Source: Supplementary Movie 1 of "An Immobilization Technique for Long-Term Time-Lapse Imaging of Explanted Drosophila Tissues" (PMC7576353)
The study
The authors dissect Drosophila tissues from larvae and adults, hold them in low-gelling agarose (0.4%) under culture medium (Schneider's with insulin, serum and antibiotics), and film them by 2-photon microscopy to test whether the method suits long-term live imaging.

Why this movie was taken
It is the comparison with existing protocols, using the well-studied neural stem cells (neuroblasts) of the wandering third-instar brain. The genotype is His2Av::eGFP, a fluorescent histone that marks chromatin, so nuclei and chromosomes appear bright on black. The region is the central brain, chosen to contain only type I neuroblasts. Neuroblasts are recognised as large superficial cells (about 10–15 µm across); ganglion mother cells (GMCs) are the progenitors they produce. After a title card there is one greyscale panel, with an hh:mm:ss clock at lower left, reading 03:18:36 in the last frame. Example cells are highlighted. The frame interval is not stated. Scale bar 10 µm.

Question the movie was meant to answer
How do neuroblasts and GMCs behave over several hours in a brain cultured and immobilised this way, without added larval fat bodies?

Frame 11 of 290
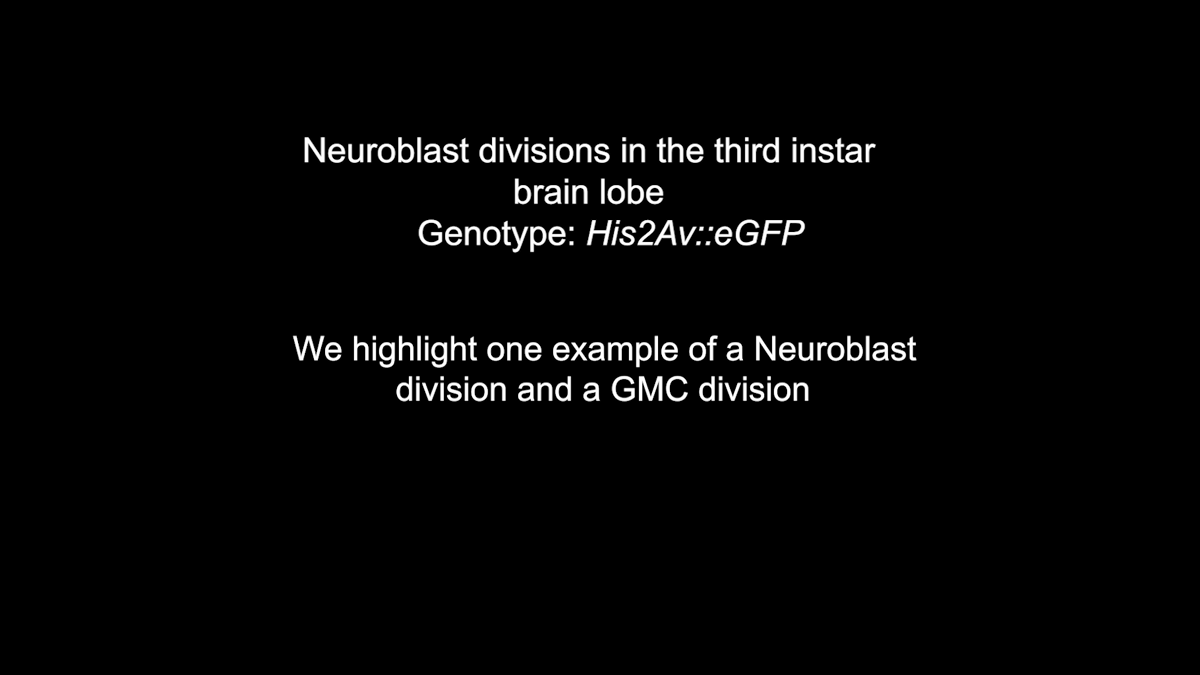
The system is the central brain of a wandering third-instar larva, where type I neuroblasts build the adult nervous system. In other work, these large superficial stem cells polarise each cycle: an apical Par complex orients the spindle and drives fate determinants such as Prospero, Numb and Brat to the basal cortex. The division is therefore unequal, renewing the neuroblast and budding off a small GMC, which typically divides once more, symmetrically in size, into two neurons or glia. Cultured larval neuroblasts usually cycle in roughly one to two hours, whereas GMCs take several hours, so a film of over three hours could catch repeated neuroblast divisions but probably only one per GMC.

His2Av::eGFP is a histone H2A variant incorporated into chromatin, so it should report condensation, metaphase alignment, anaphase separation and daughter nuclear size, but not cortical polarity or the membrane. The test is whether explanted cells keep cycling under agarose without fat bodies, which are often added to supply growth-promoting signals; insulin and serum may substitute here.

The state of the tissue cannot be judged yet: this frame is only the title card, which promises one neuroblast and one GMC division and shows no cells.

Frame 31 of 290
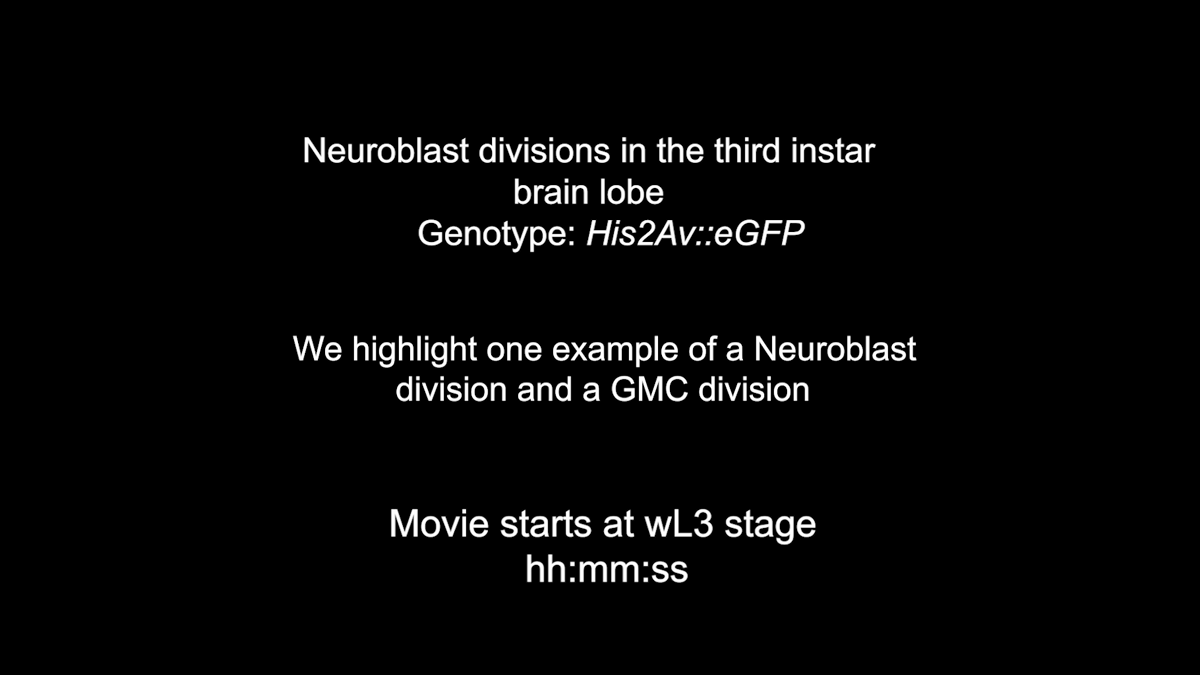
The brain itself is still unseen: the title card has only added that filming starts at the wandering third-instar stage, so no cell behaviour can be read from this interval.

That stage matters for the biology. In other work, type I neuroblasts of the central brain, reactivated from quiescence earlier in larval life, are still dividing rapidly in wandering larvae, and most stop only later, in the pupa, when ecdysone signalling and altered metabolism shrink them and they finally exit the cycle. Over roughly three hours, then, a healthy explant should keep its neuroblasts large and cycling. If divisions slowed or cells arrested in mitosis, culture stress, lost growth signals or light damage would be likelier causes than normal developmental exit, although removing the brain from the larva also cuts it off from its normal hormone supply.

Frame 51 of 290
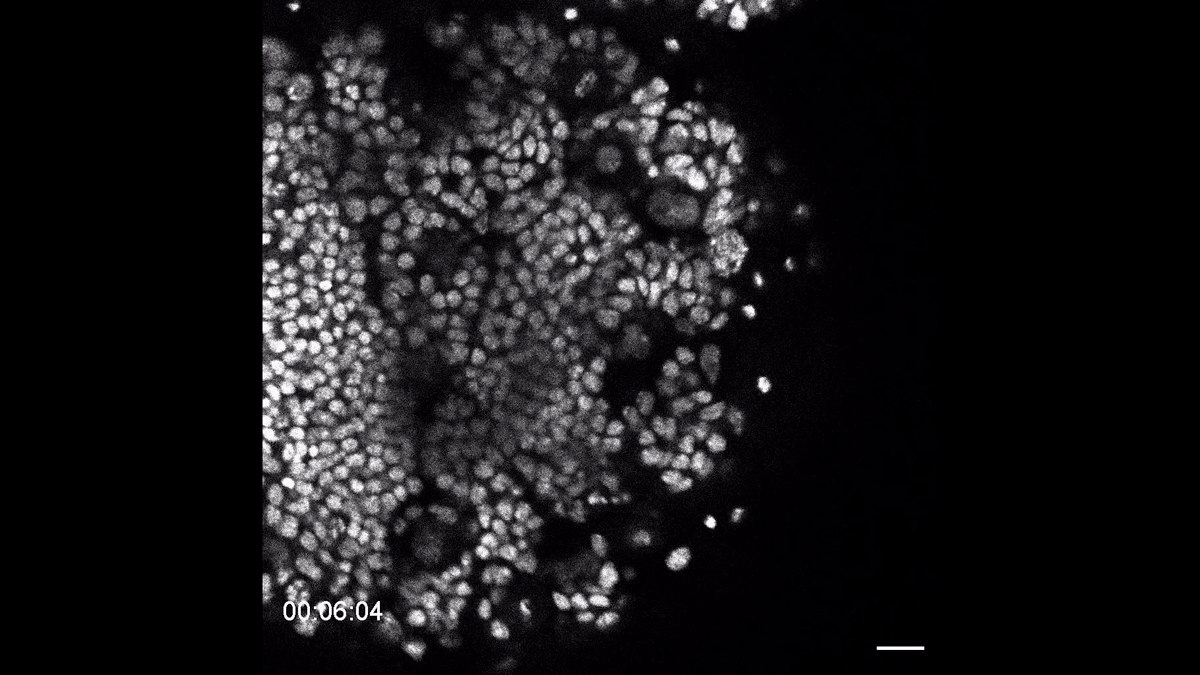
The explanted brain now comes into view six minutes into filming, with its neural lineages intact: large neuroblasts lie near the lobe's edge beside tightly packed smaller cells, probably their GMCs and young neurons. The likely neuroblasts have broad, faint nuclei, the largest about 10 µm across, each set in a dark halo of unlabelled cytoplasm. Their faintness fits interphase, with decondensed chromatin spreading His2Av::eGFP through a large volume, whereas the 3–4 µm nuclei of the smaller cells pack similar DNA more tightly and shine brighter.

One large nucleus at the lobe margin is coarsely speckled and bright. It could be a neuroblast condensing its chromosomes in prophase, or a polyploid surface glial cell; alignment into a metaphase plate would settle it. A compact bar-like nucleus elsewhere may already be mitotic. The isolated bright spots outside the main cell mass could be surface-cell nuclei or condensed dying cells, but most nuclei look smooth and intact, so there is no sign of widespread death.

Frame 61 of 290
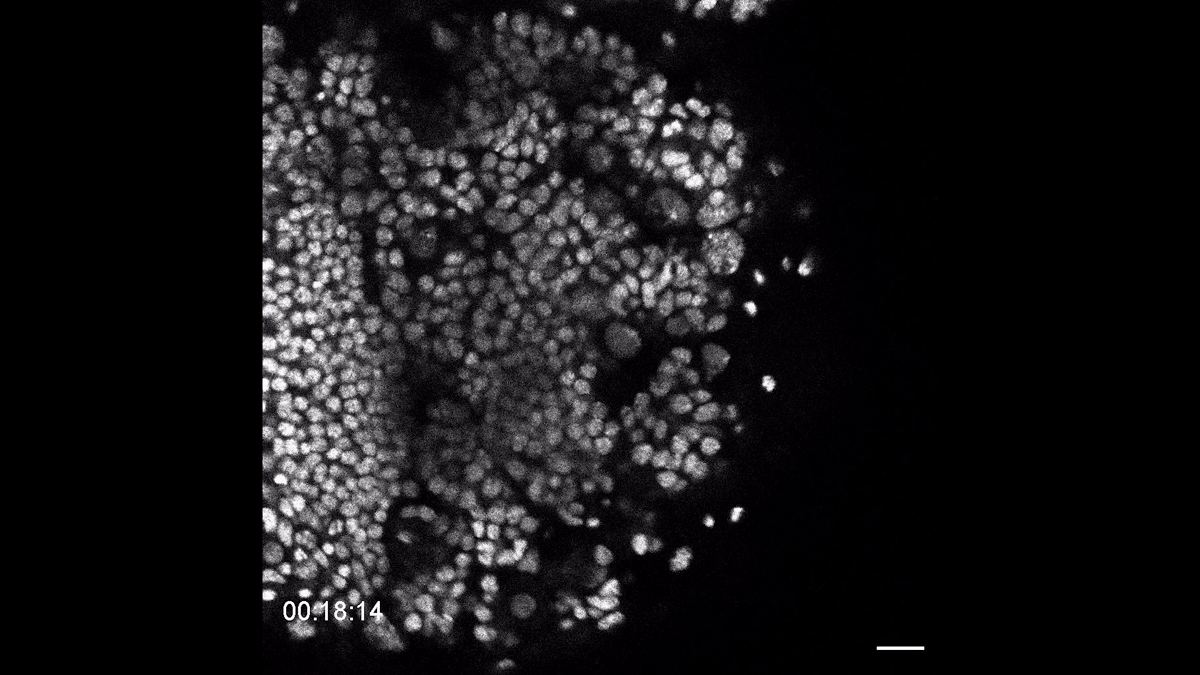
One neuroblast enters mitosis while another leaves it, so the cell cycle is running in the explant without fat bodies. The large cell capped by a crescent of small nuclei, probably its own progeny, still has a broad, faint nucleus at 8 minutes. By 10 minutes its chromatin has collapsed into a compact body in dark cytoplasm, and it holds a short bar from 12 to 16 minutes. In other work neuroblast mitosis is semi-closed: the nuclear pores come apart but a lamina and a perforated envelope persist (PMC8491657), so spindle capture need not mean complete envelope breakdown. At 18 minutes a bright set lies about 4 µm nearer the crescent, probably the GMC-bound half in anaphase; its sister is not seen.

Near the lower edge, the bar seen at 6–8 minutes becomes two touching bodies at 10 minutes. By 12 minutes one compact body about 2 µm across remains, and it swells to nearly 5 µm by 18 minutes. A focus shift alone would not give this steady rounding and dimming, so this cell, probably also a neuroblast, completes anaphase and decondenses its chromosomes.

The speckled marginal nucleus has not aligned its chromatin in 12 minutes, and a similar one has come into view beside it, so polyploid glia now seem likelier than prophase.

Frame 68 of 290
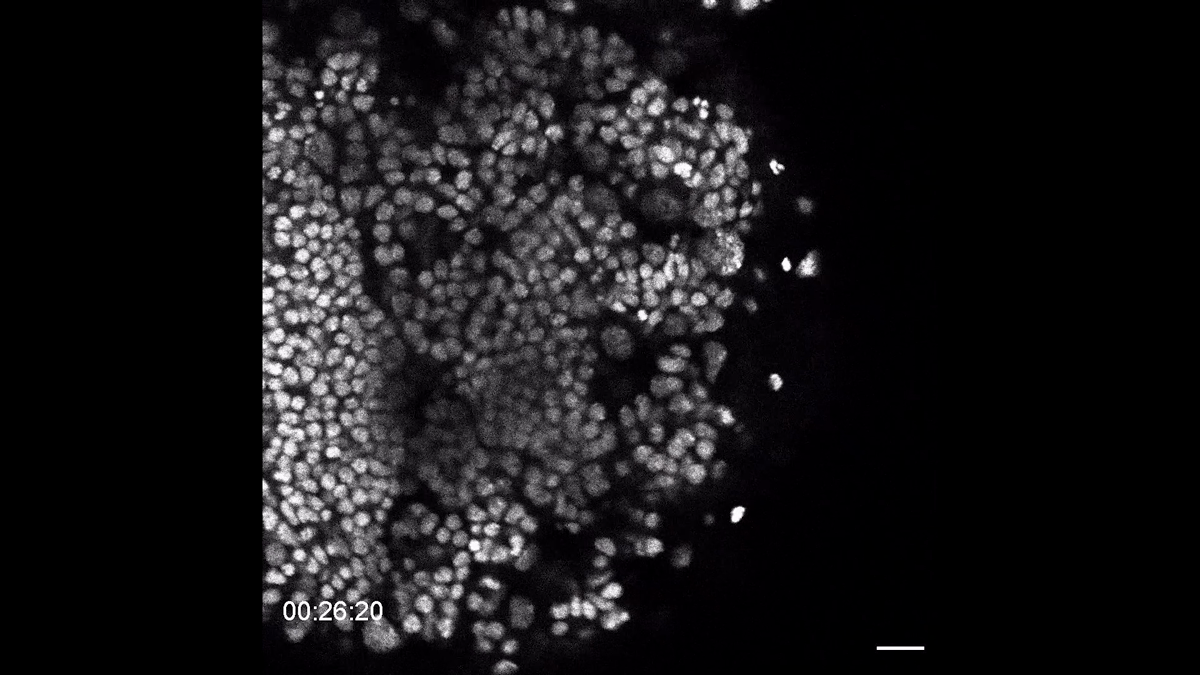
The dividing neuroblast has probably left mitosis, but its two daughters cannot be identified. Its chromatin bar is gone by 20 minutes, where a small nucleus appears at the edge of the progeny crescent. This would fit a new GMC, its envelope re-sealed and its chromosomes decondensing. No large nucleus returns, however. By 26 minutes small nuclei fill much of what had been dark cytoplasm, and surface nuclei change elsewhere too, so the optical section is probably sliding into the lineage below. Drift could also explain why another faint neuroblast nucleus, to the left of the central cell mass, fades to dark.

The neuroblast near the lower edge goes on rebuilding its interphase nucleus after its anaphase at about 10 minutes: it enlarges from nearly 5 to about 5.5 µm and becomes oval. Beside the gap near the lobe margin, another neuroblast still has a broad, intact nucleus. The lower speckled marginal nucleus still forms no plate, again favouring polyploid glia.

Near the upper margin, a bright, compact streak at 24 minutes looks like two or three small bodies by 26 minutes. Mitotic chromosomes of a GMC are possible, but so is a fragmenting apoptotic nucleus; two bodies that move apart and decondense would favour division.

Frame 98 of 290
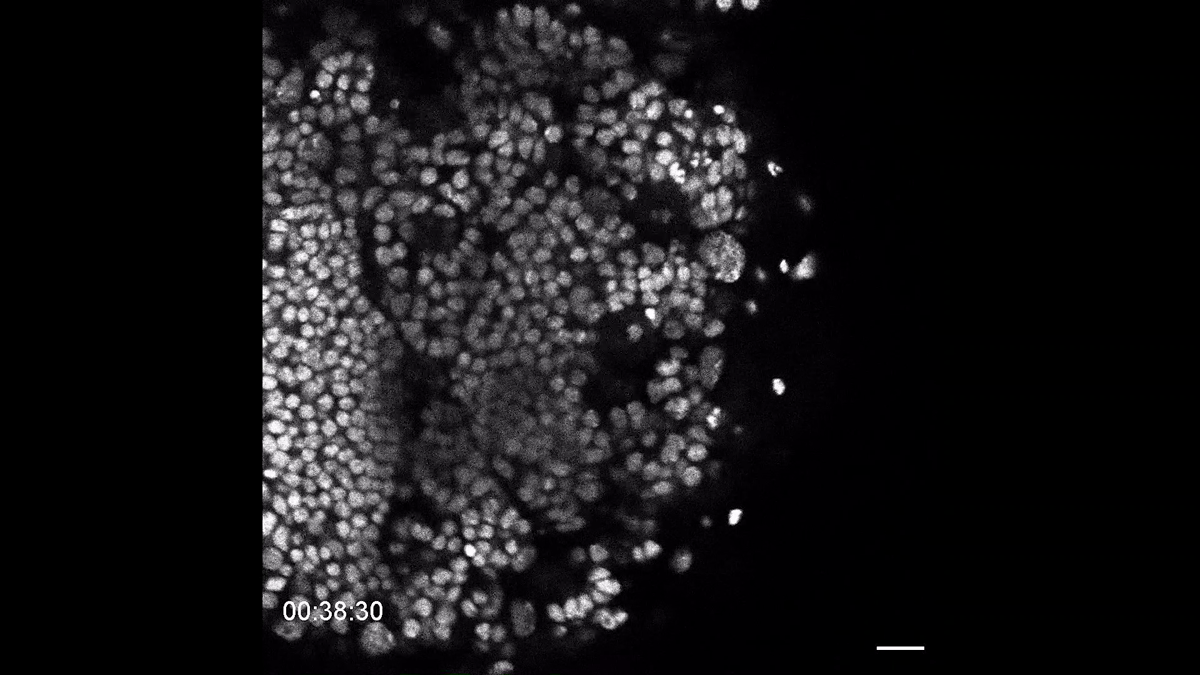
The neuroblast beside the gap near the lobe margin goes from an intact nucleus through anaphase in about ten minutes, so its broad nucleus at 26 minutes was probably already in late G2 or early prophase. Its chromosomes are loose clumps at 28 minutes and a tilted plate from 30 to 34 minutes. At 36 minutes two chromatin sets lie about 5.5 µm apart, across the old plate, as expected once cohesin is cut and the spindle pulls sisters apart. By 38 minutes one set is a compact nucleus about 3 µm across, while the other cannot be told from neighbouring nuclei, so unequal division is not shown. The authors' asterisk marks a different neuroblast: the wedge-shaped nucleus at the lobe margin across the gap, which stays decondensed.

A second neuroblast, nearer the upper margin, follows: its nucleus turns mottled and faint by 28–30 minutes and its chromatin forms a loose bar at 32–36 minutes, probably prometaphase to metaphase.

The streak near the upper margin proves mitotic. It becomes an upright plate, then two similar bodies about 2 µm across that are nearly 5 µm apart at 36 minutes and over 6 µm by 38, a near-equal separation fitting a GMC. A nearby bright nucleus gives way to scattered fragments, suggesting apoptosis, though drift could contribute.

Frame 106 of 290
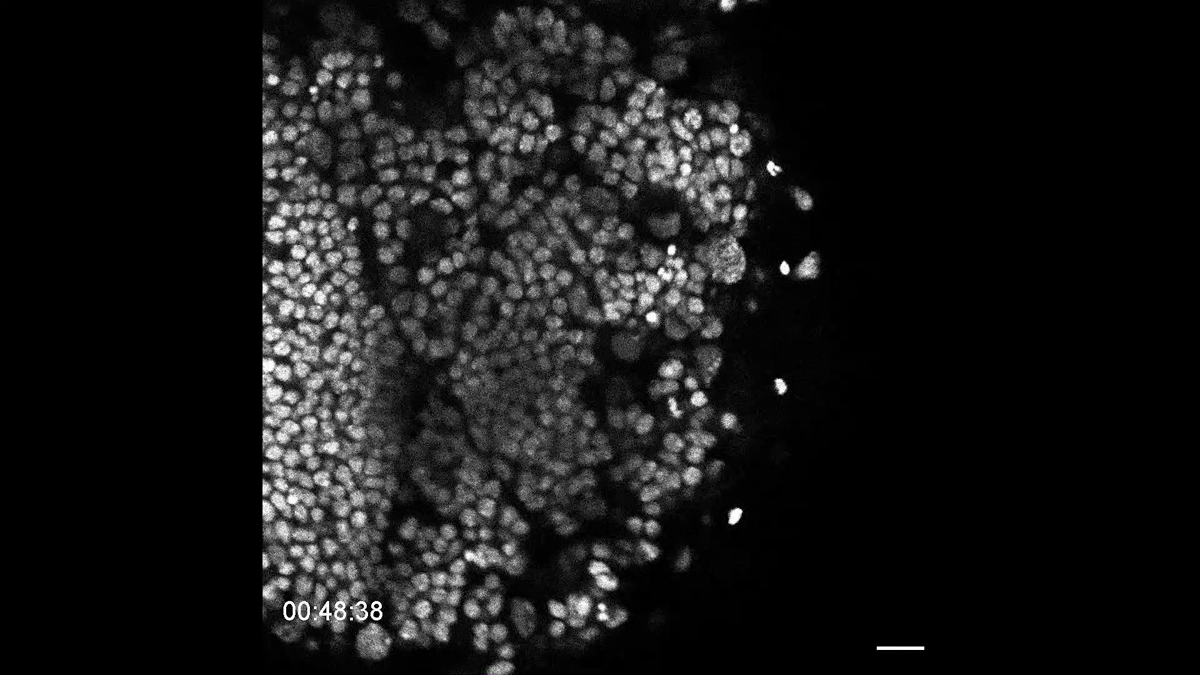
The two neuroblasts that had just been in mitosis rebuild their interphase nuclei, so the stem cells complete division in this culture. Beside the gap, the compact nucleus of about 3 µm at 38 minutes dims and swells within the large cell's dark cytoplasm to about 6 µm by 48 minutes, which identifies it as the renewed neuroblast's own nucleus. The neuroblast nearer the upper margin does the same: two faint chromatin pieces at 38 minutes give way to one compact body, then a broad, smooth nucleus. In other work the neuroblast nucleus keeps growing after division while the GMC's hardly does, because the neuroblast inherits most of the available ER and nuclear membrane (PMC8491657). Neither GMC sister can be identified here.

Near the upper margin, the two bodies of the small near-equal division lose their brightness, the inner one by about 42 minutes and the outer by about 46, as expected if both daughters decondense into interphase.

Beyond the gap, another small cell gathers its chromatin into a short, bright bar by about 46 minutes, possibly a GMC metaphase plate, but no separation yet. The probable apoptotic fragments disappear from the section, through clearance or drift.

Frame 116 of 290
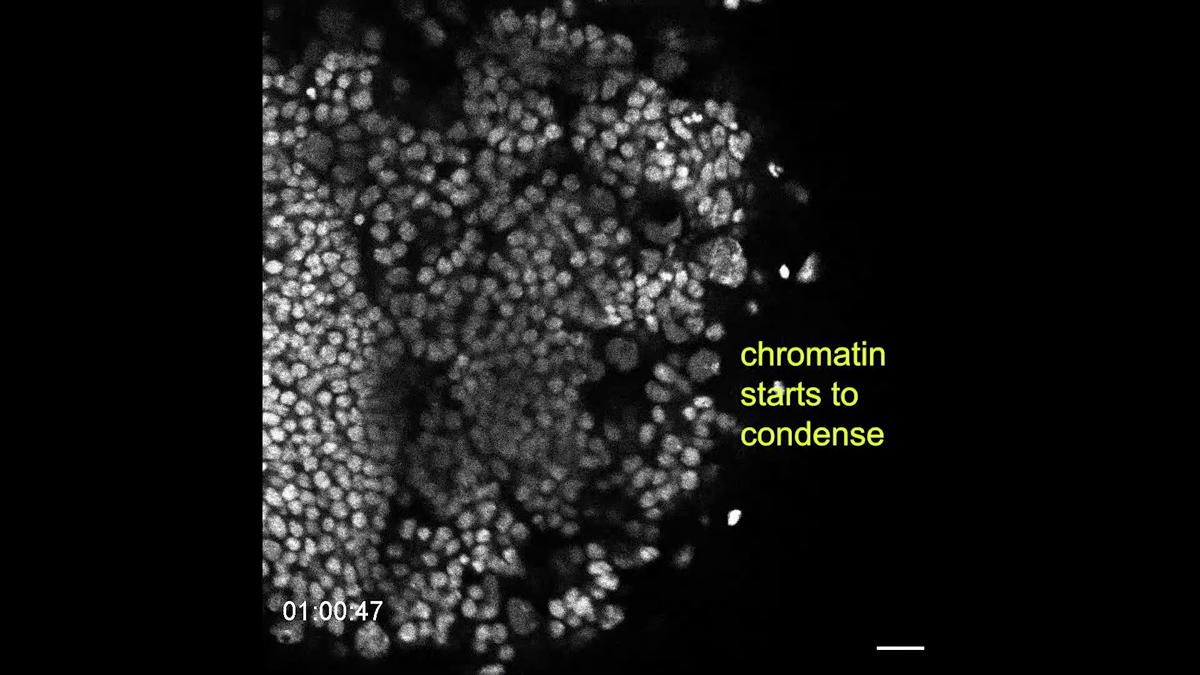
A probable GMC finishes a symmetric division, showing that progenitors as well as stem cells can segregate chromosomes in this explant. Beyond the gap, its short plate is sharpest at 50 minutes; at 52 minutes two compact bodies of similar size, just over 2 µm, lie about 4 µm apart on either side of the old plate, and by 56 minutes they are about 7.5 µm apart. Both then dim and enlarge and can still be followed at 1 h, so two like-sized daughters are re-forming interphase nuclei.

Near the upper margin, another small cell enters mitosis: its nucleus resolves into bright clumps by 54 minutes and forms a ragged bar by 59 minutes, probably prometaphase to metaphase.

The renewed neuroblast beside the gap keeps a round interphase nucleus with little further growth. The neuroblast nearer the upper margin instead bends its nucleus into a cup around unlabelled cytoplasm, perhaps pushed by a centrosomal aster or vacuole.

The authors' caption of starting condensation refers to their marked neuroblast at the lobe margin. Its wedge-shaped nucleus rounds up to about 6 µm between 52 and 60 minutes but is still fairly smooth. Cultured neuroblasts round up as mitosis begins (PMC6138640), so this one is probably late in G2.

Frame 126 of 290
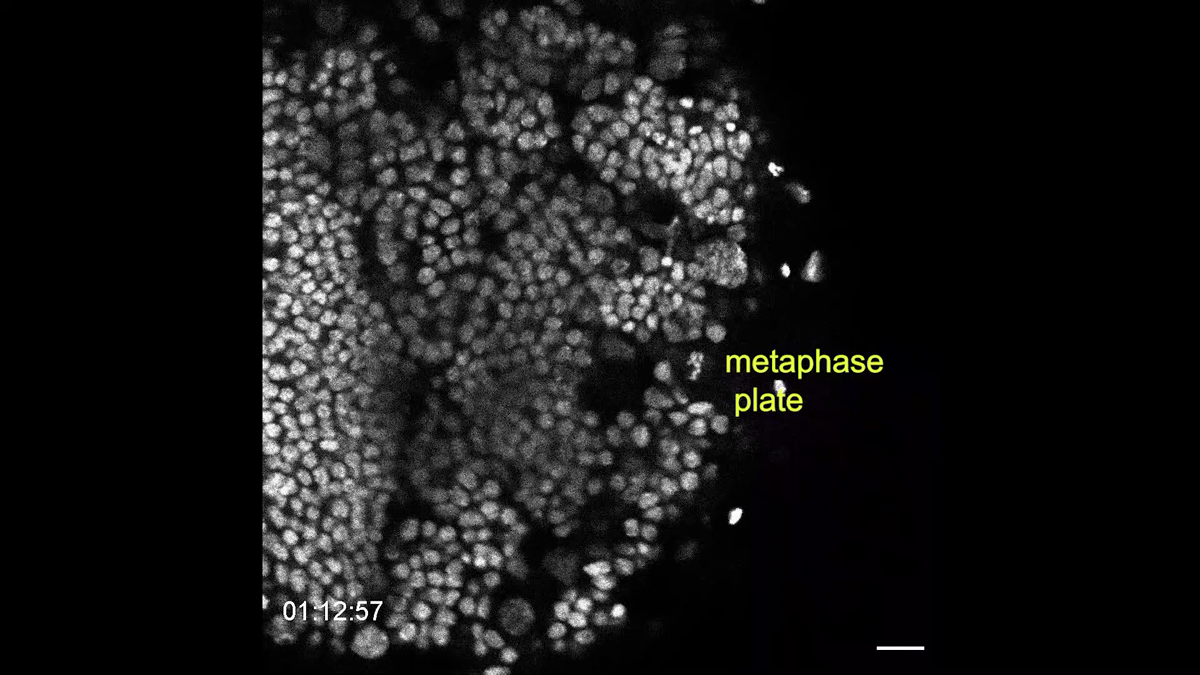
The authors' marked neuroblast, at the lobe margin across the gap from the renewed one, goes from prophase to chromosome alignment. Its nucleus of about 6 µm is still fairly even at 1 h 03 min, is mottled from 1 h 07 min to 1 h 11 min as chromosomes compact, and by 1 h 13 min has been replaced by a ragged bar 5–6 µm long in dark cytoplasm. Spindle microtubules must by now reach the kinetochores and gather the chromosomes; the loose outline suggests alignment is unfinished, although the caption calls it a metaphase plate. Its condensation takes about six minutes.

Near the upper margin, the small cell's plate gives way at 1 h 07 min to two compact bodies about 3.5 µm apart, which are over 6 µm apart by 1 h 11 min: another near-equal separation, fitting a GMC anaphase. A neighbour in the same cluster gathers its chromatin into a ragged bar over the same minutes, so several progenitors are in mitosis together.

The renewed neuroblast's nucleus becomes oval and then fades, probably drifting out of section rather than dividing again so soon.

